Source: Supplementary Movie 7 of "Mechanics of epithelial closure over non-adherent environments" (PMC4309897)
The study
The authors print fibronectin patterns with a bare region in the middle, block that region with Pluronics so that cells cannot attach to it, seed epithelial cells around it, and study how cell sheets behave at such gaps.

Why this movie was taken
It tests the role of cell-cell adhesion. The cells are HaCaT human keratinocytes stably depleted of α-catenin, an adaptor protein of adherens junctions, by retroviral shRNA. Cells are seeded at high density, left 1–2 h to attach, and floating cells are washed off before imaging. Single phase-contrast view; the cells carry no fluorescent marker that the paper mentions for this movie. The red tint most likely marks the fibronectin-coated area (as in the paper's figures), and the untinted dark circle is the non-adhesive gap, 100 µm in diameter. The printed clock runs from 00:00 to 40:00 hrs over 61 frames, so about 40 min per frame if evenly spaced. Scale bar 50 µm.

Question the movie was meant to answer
How do cells lacking α-catenin behave around a non-adhesive gap, and does the gap change over time?

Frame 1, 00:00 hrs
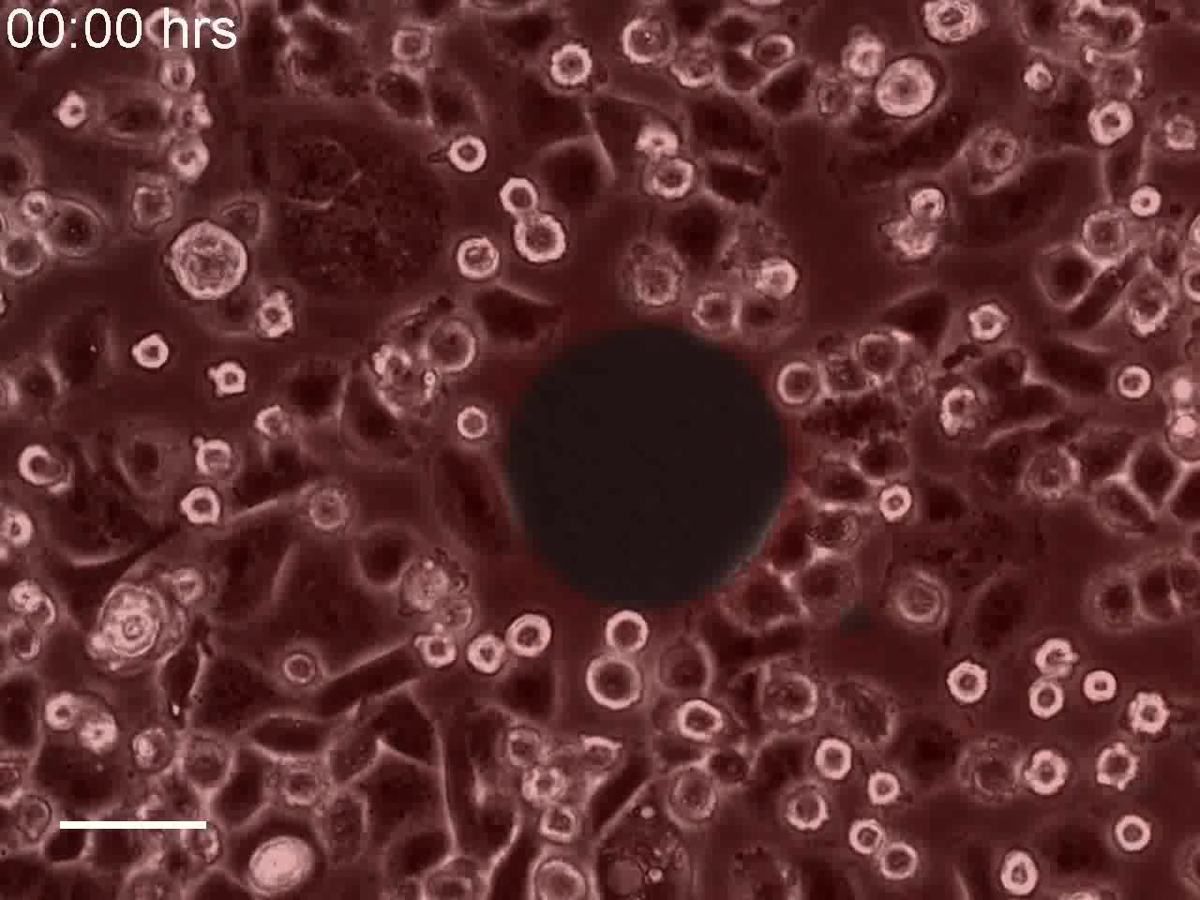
HaCaT keratinocytes grip the printed fibronectin through integrins and normally join into a sheet through adherens junctions, where α-catenin links the E-cadherin–β-catenin complex to actin. That link lets neighbours share contractile tension. In normal keratinocyte sheets, it allows cells bordering a non-adhesive gap to pull together, probably through a continuous actomyosin ring along the edge, and draw a suspended sheet across ground they cannot grip. Depleting α-catenin should weaken this coupling while leaving integrin-based spreading and crawling largely available, so the movie asks whether adhesion to the substrate alone can close the gap.

At the start, the cells are still settling into a layer. Many are round and phase-bright, which fits cells not yet spread, though some may be dividing, dying or sitting on top of others. Others have already flattened on the fibronectin into thin, phase-dark bodies, a few of them very large. Flattened cells touch along bright borders, most clearly below and left of the gap, but contact in phase contrast does not show that their junctions bear load. The Pluronic-blocked circle is empty. Flat and rounded cells lie around its rim without forming a continuous margin, and none visibly extends across it.

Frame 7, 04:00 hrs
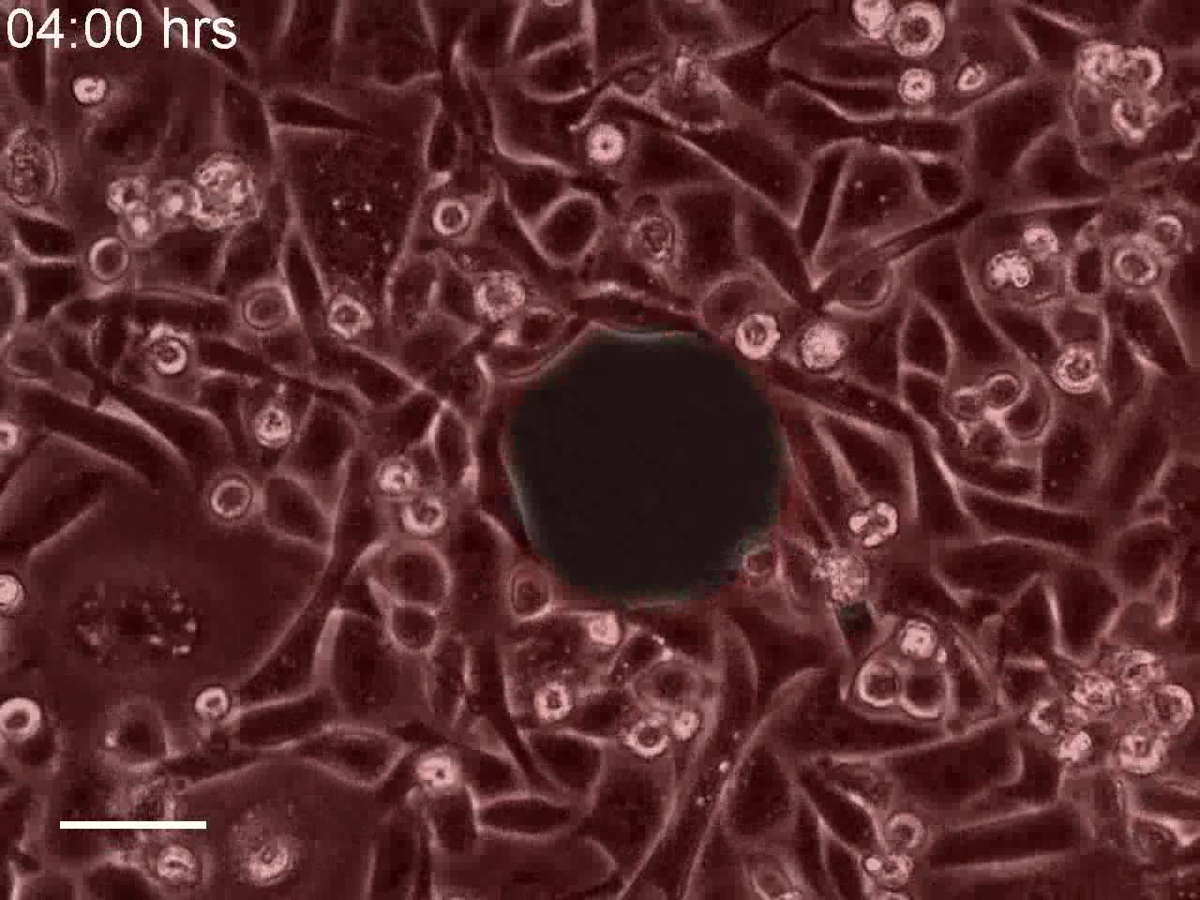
The keratinocytes are converting integrin attachment into spreading and crawling, so these functions survive α-catenin depletion. Many round cells have flattened, filling much of the bare fibronectin, and neighbours rearrange from frame to frame. One large round cell left of the gap stays rounded until 02:40, then by 03:20 has opened into a giant thin cell; late spreading or re-spreading after an abnormal division could explain this. Many cells are now elongated, even spindle-shaped, and point in different directions despite being crowded, which fits weak junctional coupling, though spreading and migration alone can also elongate cells.

Flattened cells now line much of the rim, one stretched along its upper side. Their edges cut slightly across the circle at the upper and lower left, probably held by adhesions on the fibronectin at either end. At the lower right, a similar edge reached over the gap at 02:40 but was gone by 03:20. The gap remains essentially full size: cells reach its border but have not built a lasting suspended sheet.

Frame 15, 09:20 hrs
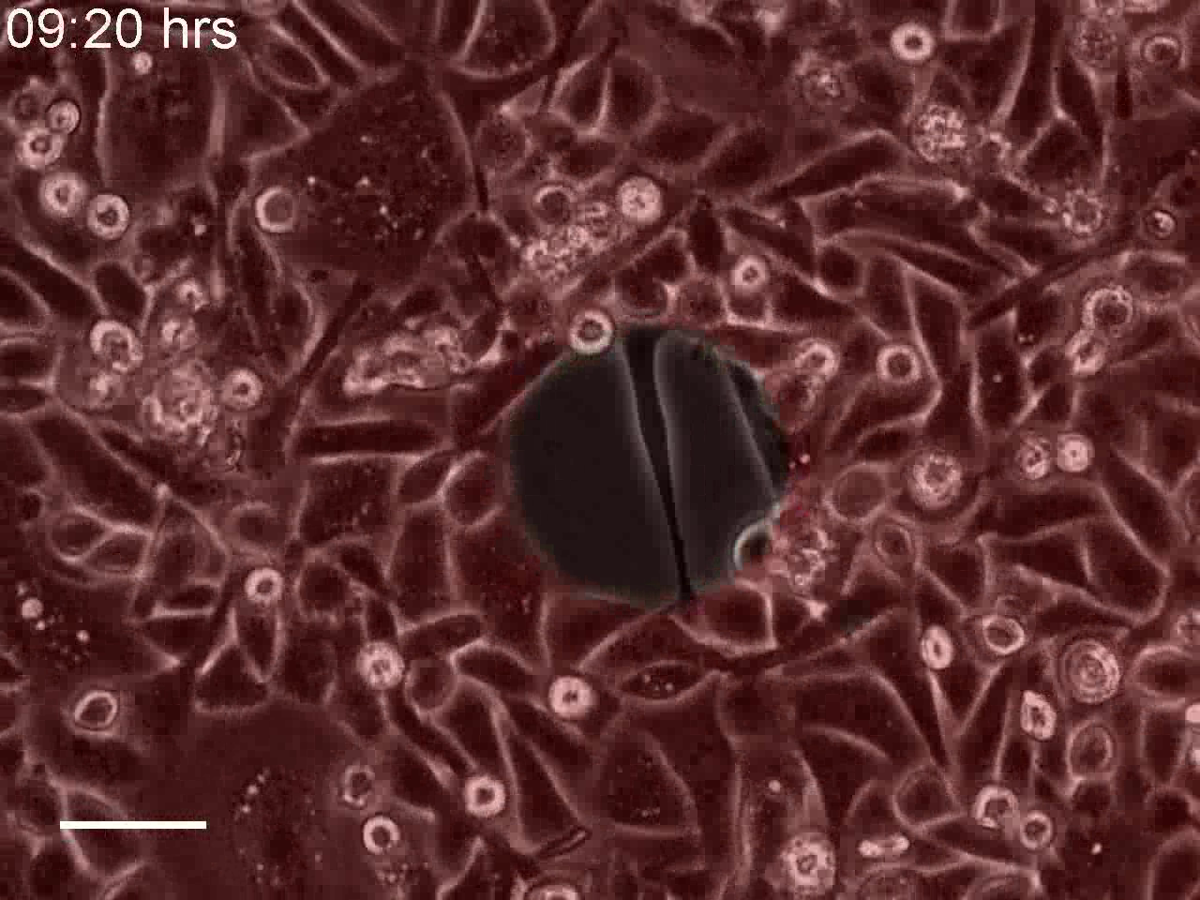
The keratinocytes now bridge the gap as separate strands rather than advancing as a coupled sheet. A strand or edge cuts across the left side at 04:40 but is gone by 06:00. At 07:20 a cell edge forms a chord along the right side, and by 08:40 a thin dark strand spans the gap nearby, possibly the same cell pulled free of the rim. By 09:20 a strand crosses near the middle; if it is the same one, it shifted about 20 µm in 40 min. It is probably one or two stretched cells, held by integrin adhesions on the fibronectin at both ends and kept taut by actomyosin, its ends crawling along the rim.

Bare surface remains on both sides of the strand, although another edge covers part of the right side. Neighbours do not follow it inward, as expected if depleting α-catenin leaves single-cell contractility intact but weakens force transfer through junctions. A round cell at the left rim at 06:40–07:20 shows no sign of spreading on the blocked surface.

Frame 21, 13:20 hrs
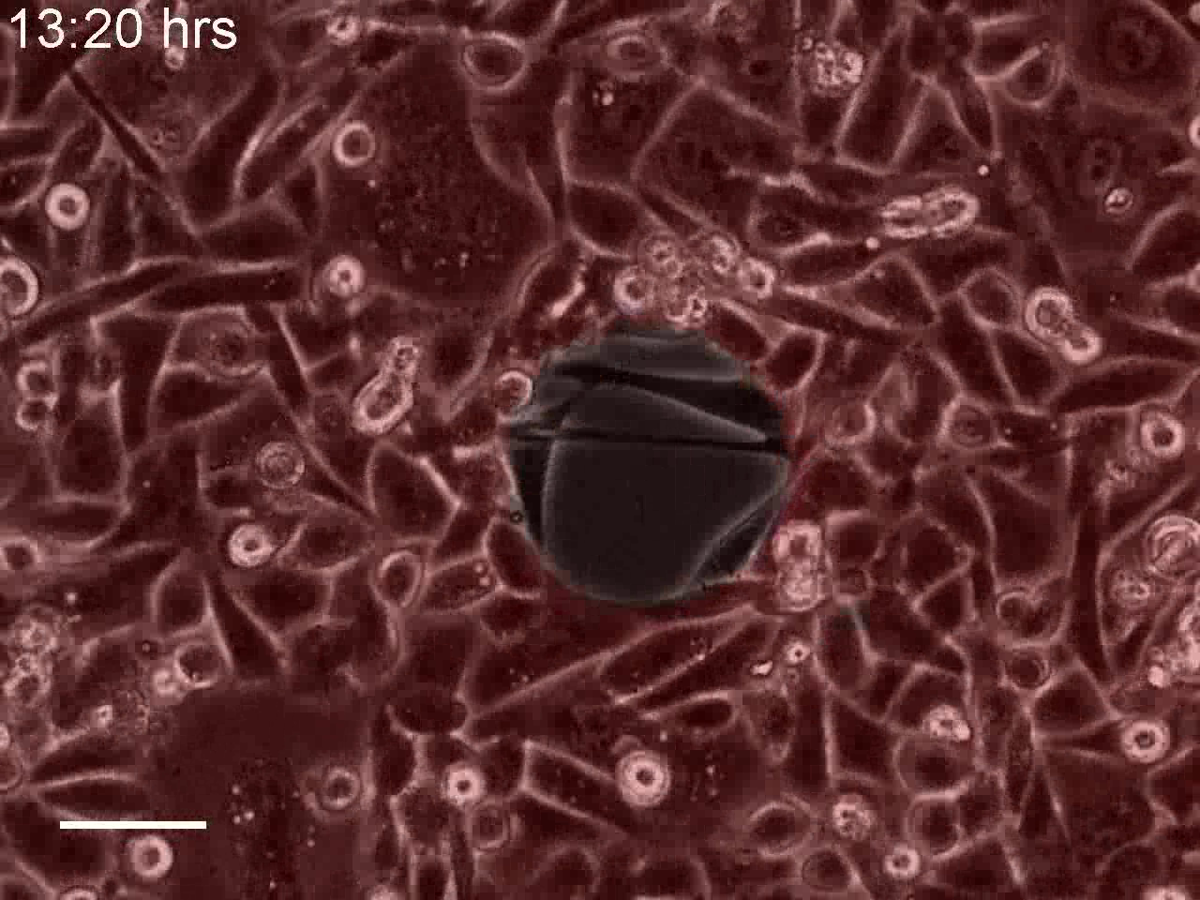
The α-catenin-depleted keratinocytes keep building and losing bridges over the gap, so no single bridge lasts even though more of the gap is crossed by the end of this interval. The central strand thins through 10:40, and by 11:20 only short stubs remain at the upper and lower rim, with bare surface between them. That fits a stretched bridge snapping or pinching apart under its own actomyosin tension, with each end retracting to its fibronectin anchorage. A weak cell-cell contact may have been the breaking point, but phase contrast cannot show whether the strand was one cell or two.

Cells then bridge elsewhere. Edges cut across the left and upper rim from 11:20, and a roughly horizontal strand crosses the upper half by 12:40. By 13:20 two strands span the gap, with further cell edges across the left and lower right, and roughly half of the gap is still visibly bare, down from about two thirds at 09:20. Cover therefore rises, but by adding separate cells that cross in different directions and leave the lower centre bare. The surrounding cells continue to exchange neighbours, so crowding alone has not produced a coherent advancing margin.

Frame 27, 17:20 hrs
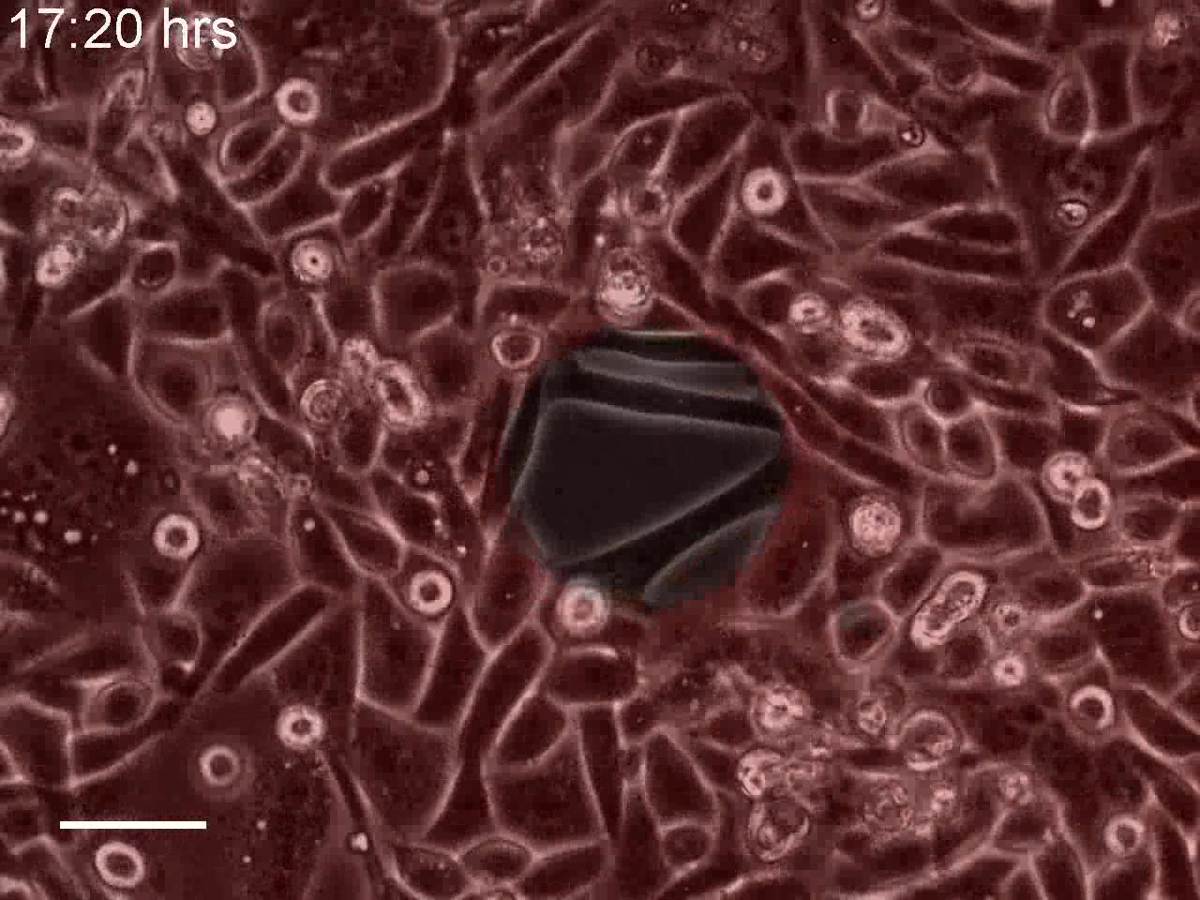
The α-catenin-depleted keratinocytes still lose individual bridges, but cells stretched across the sides of the gap now cover more of it. The thin upper strand persists to 15:20, tapers to a partial remnant extending from the left by 16:00, and is gone by 16:40, as if another bridge had parted under its own tension and retracted.

Meanwhile, the cell edge at the lower right moves inward from the rim to form a long diagonal. By 17:20 phase-dark cell bodies lie across the upper third and lower right, with narrow slits still unfilled between them and the rim, and they leave one main polygonal opening; less than half of the gap is now visibly bare. The slits show that each band is suspended on its own rather than trailed by neighbours as a sheet. The nearly straight sides of the opening suggest taut edges pulled between integrin anchorages on the fibronectin, rather than lamellipodia crawling over Pluronics. The corners and separate bands argue against one continuous contractile ring.

The gain may be temporary. Cells around the gap still rearrange and elongate along differing axes, so the bridging probably reflects individual crawling and crowding more than coordinated closure.

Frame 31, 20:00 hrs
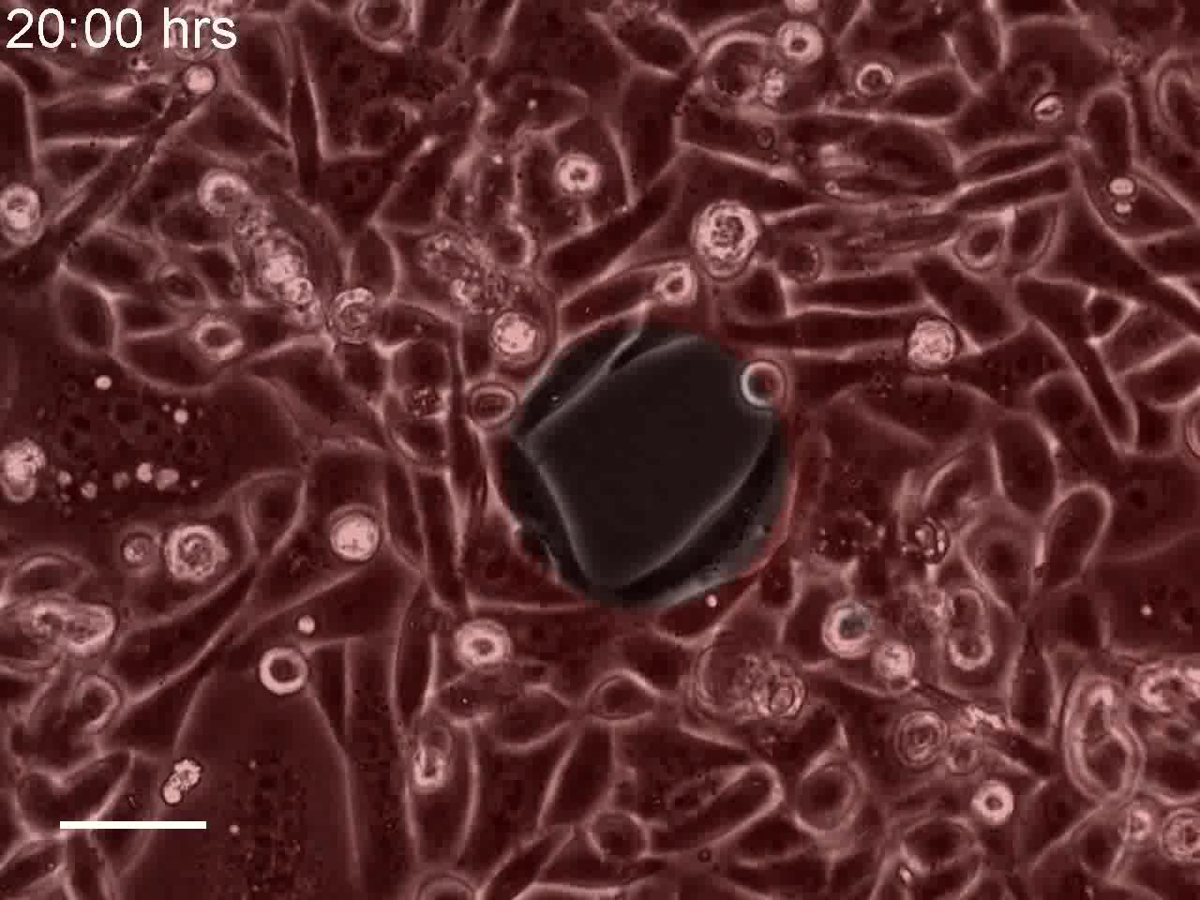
The α-catenin-depleted keratinocytes give back much of the coverage they had gained, this time mainly by swinging their bridges aside. The bands across the upper part of the gap tilt by 18:00, steepen by 18:40, and by 19:20 the remaining edge stands nearly upright close to the left rim. Their ends probably crawl along the fibronectin border, the left end downward and the upper end leftward, while actomyosin keeps the span taut; replacement by other cells between frames is also possible. This suggests that the bridges follow the migration of their anchored ends rather than being drawn toward the centre.

By 20:00, separate edges cross the upper left, lower left and lower right, leaving a larger opening that meets the rim at the upper right. The lower-right edge bows toward the rim, as expected of a contractile free edge held at its ends. A rounded cell overlaps the upper-right rim without spreading. The gain at 17:20 was therefore temporary: nothing locked those bridges into a stable sheet.

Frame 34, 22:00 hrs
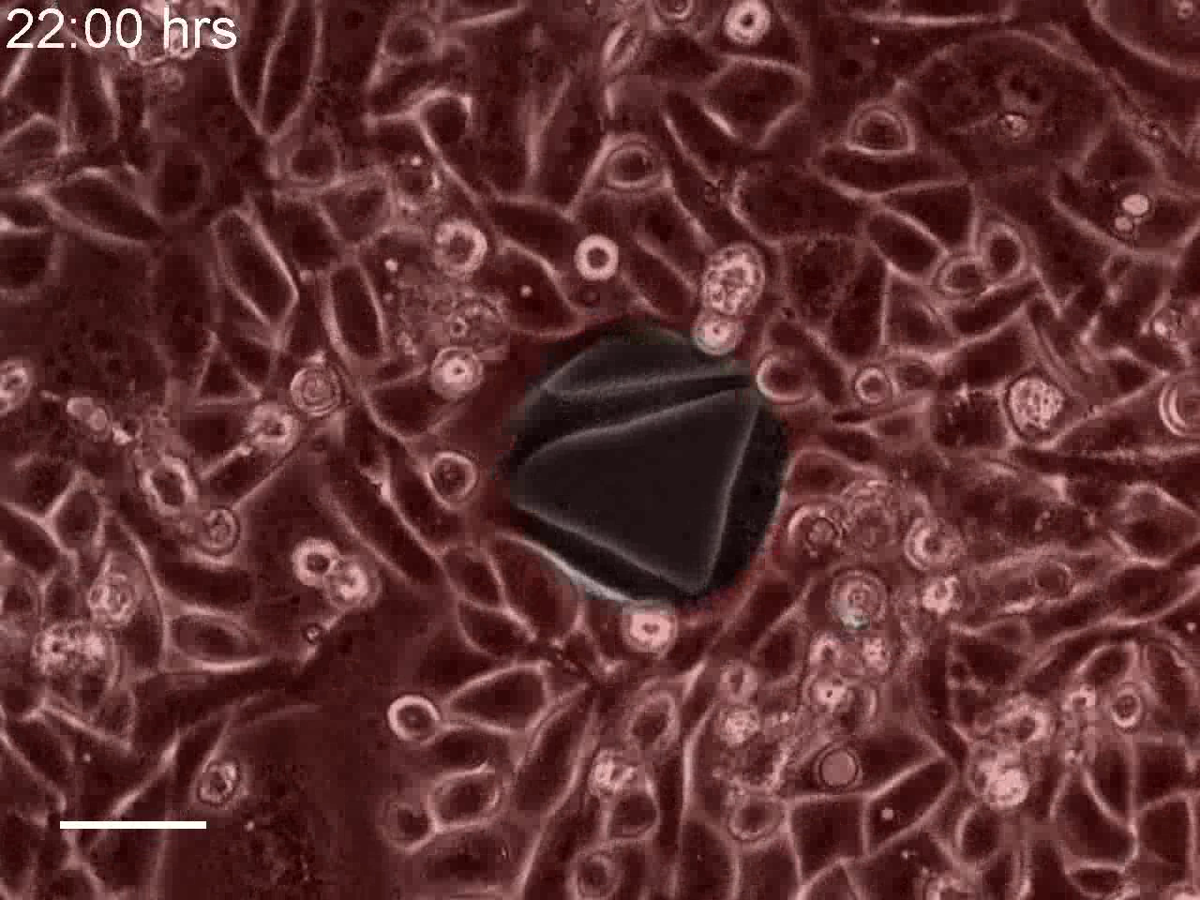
The α-catenin-depleted keratinocytes regain coverage as their bridges swing back across the gap. The upper-left edges seem to pivot about the left rim, their far ends shifting clockwise from the top toward the upper right by 22:00, while the lower-left edge lengthens until it spans the bottom. With the right-hand edge now steeper, three nearly straight edges enclose a triangular opening, roughly a third of the circle. Probably their ends crawl along fibronectin while actomyosin keeps the spans taut, though cells could also be replaced between frames. The sharp corners again suggest separate contractile edges rather than a shared ring, which would tend to round the opening.

Left of the gap, a smooth, bright round cell persists through 21:20 and two smaller round cells touch at about the same place at 22:00. Division is possible, but one frame cannot separate it from a second loose cell coming to rest beside the first, and nothing ties it to the new coverage. Round cells overlapping the rim still do not spread on Pluronics.

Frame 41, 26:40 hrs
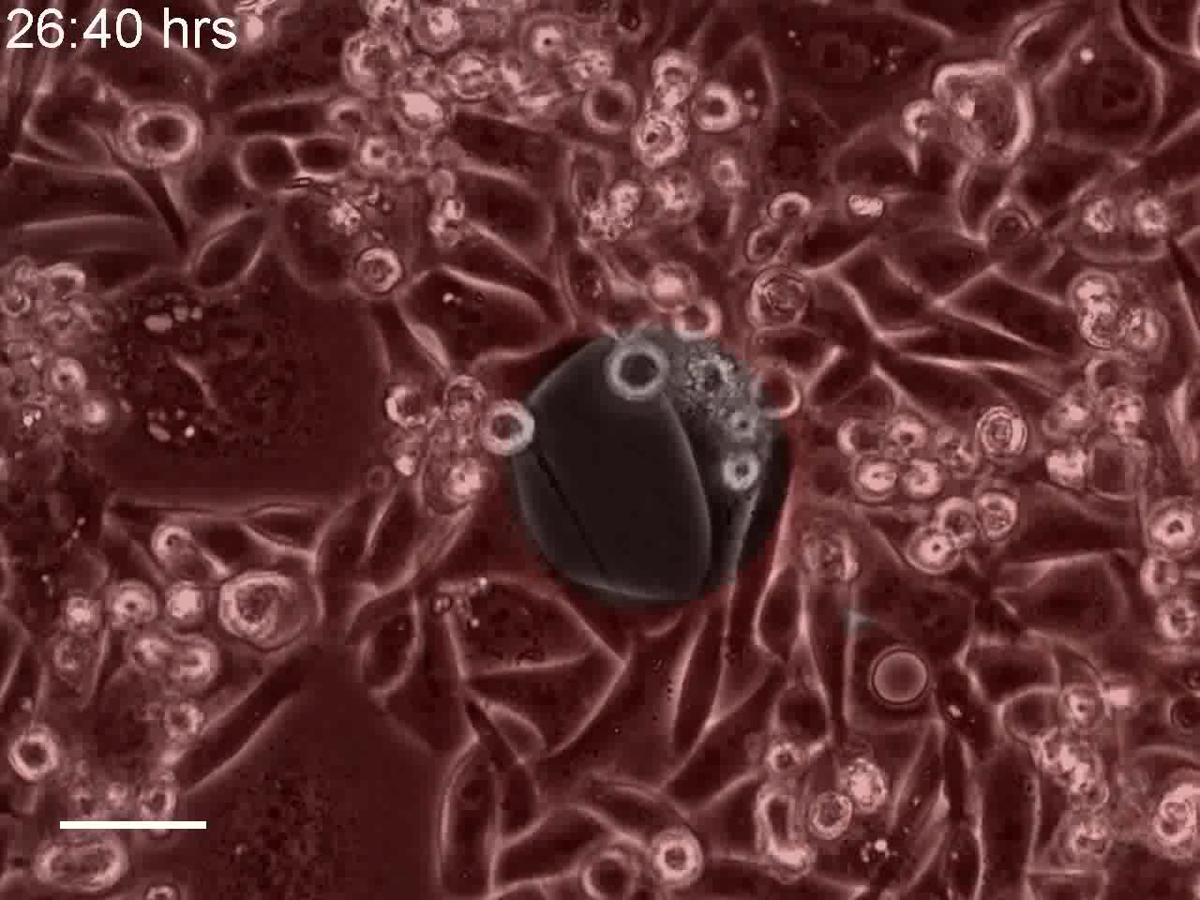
The α-catenin-depleted keratinocytes break one bridge and sweep others across the gap without closing it. The upper bridge that had reached from the left to the upper right has parted by 22:40: it ends over bare surface in a forked, blunt tip, while a small dark remnant stays at the right rim. This is the clearest sign so far that a bridge can fail mid-span, most likely under its own actomyosin tension, with its left anchorage holding. By 23:20 a strand stands nearly upright in the left part of the gap, perhaps the same cell after its free end regained fibronectin near the top. Upright strands lie near the centre and right by 24:00 and along the right side by 25:20, leaving the left largely bare. If one bridge made this passage, both its ends probably crawled along the fibronectin rim in the same direction, carrying a taut span that left no cover behind it.

By 26:40 a curved edge bounds the right-hand bridge, a new hair-thin strand crosses just inside the left rim, and a large opening remains between them. Round cells over the gap still do not spread, and a granular, blebby mass at the upper right rim may be dying cells lying on the bridge.

The round pair left of the gap is a single round cell again at 22:40, so it was probably not a division. Round cells now gather in clusters across the layer, suggesting more loosely attached, dying or dividing cells. To the left, a giant flat cell occupies a broad area, so strong substrate spreading persists.

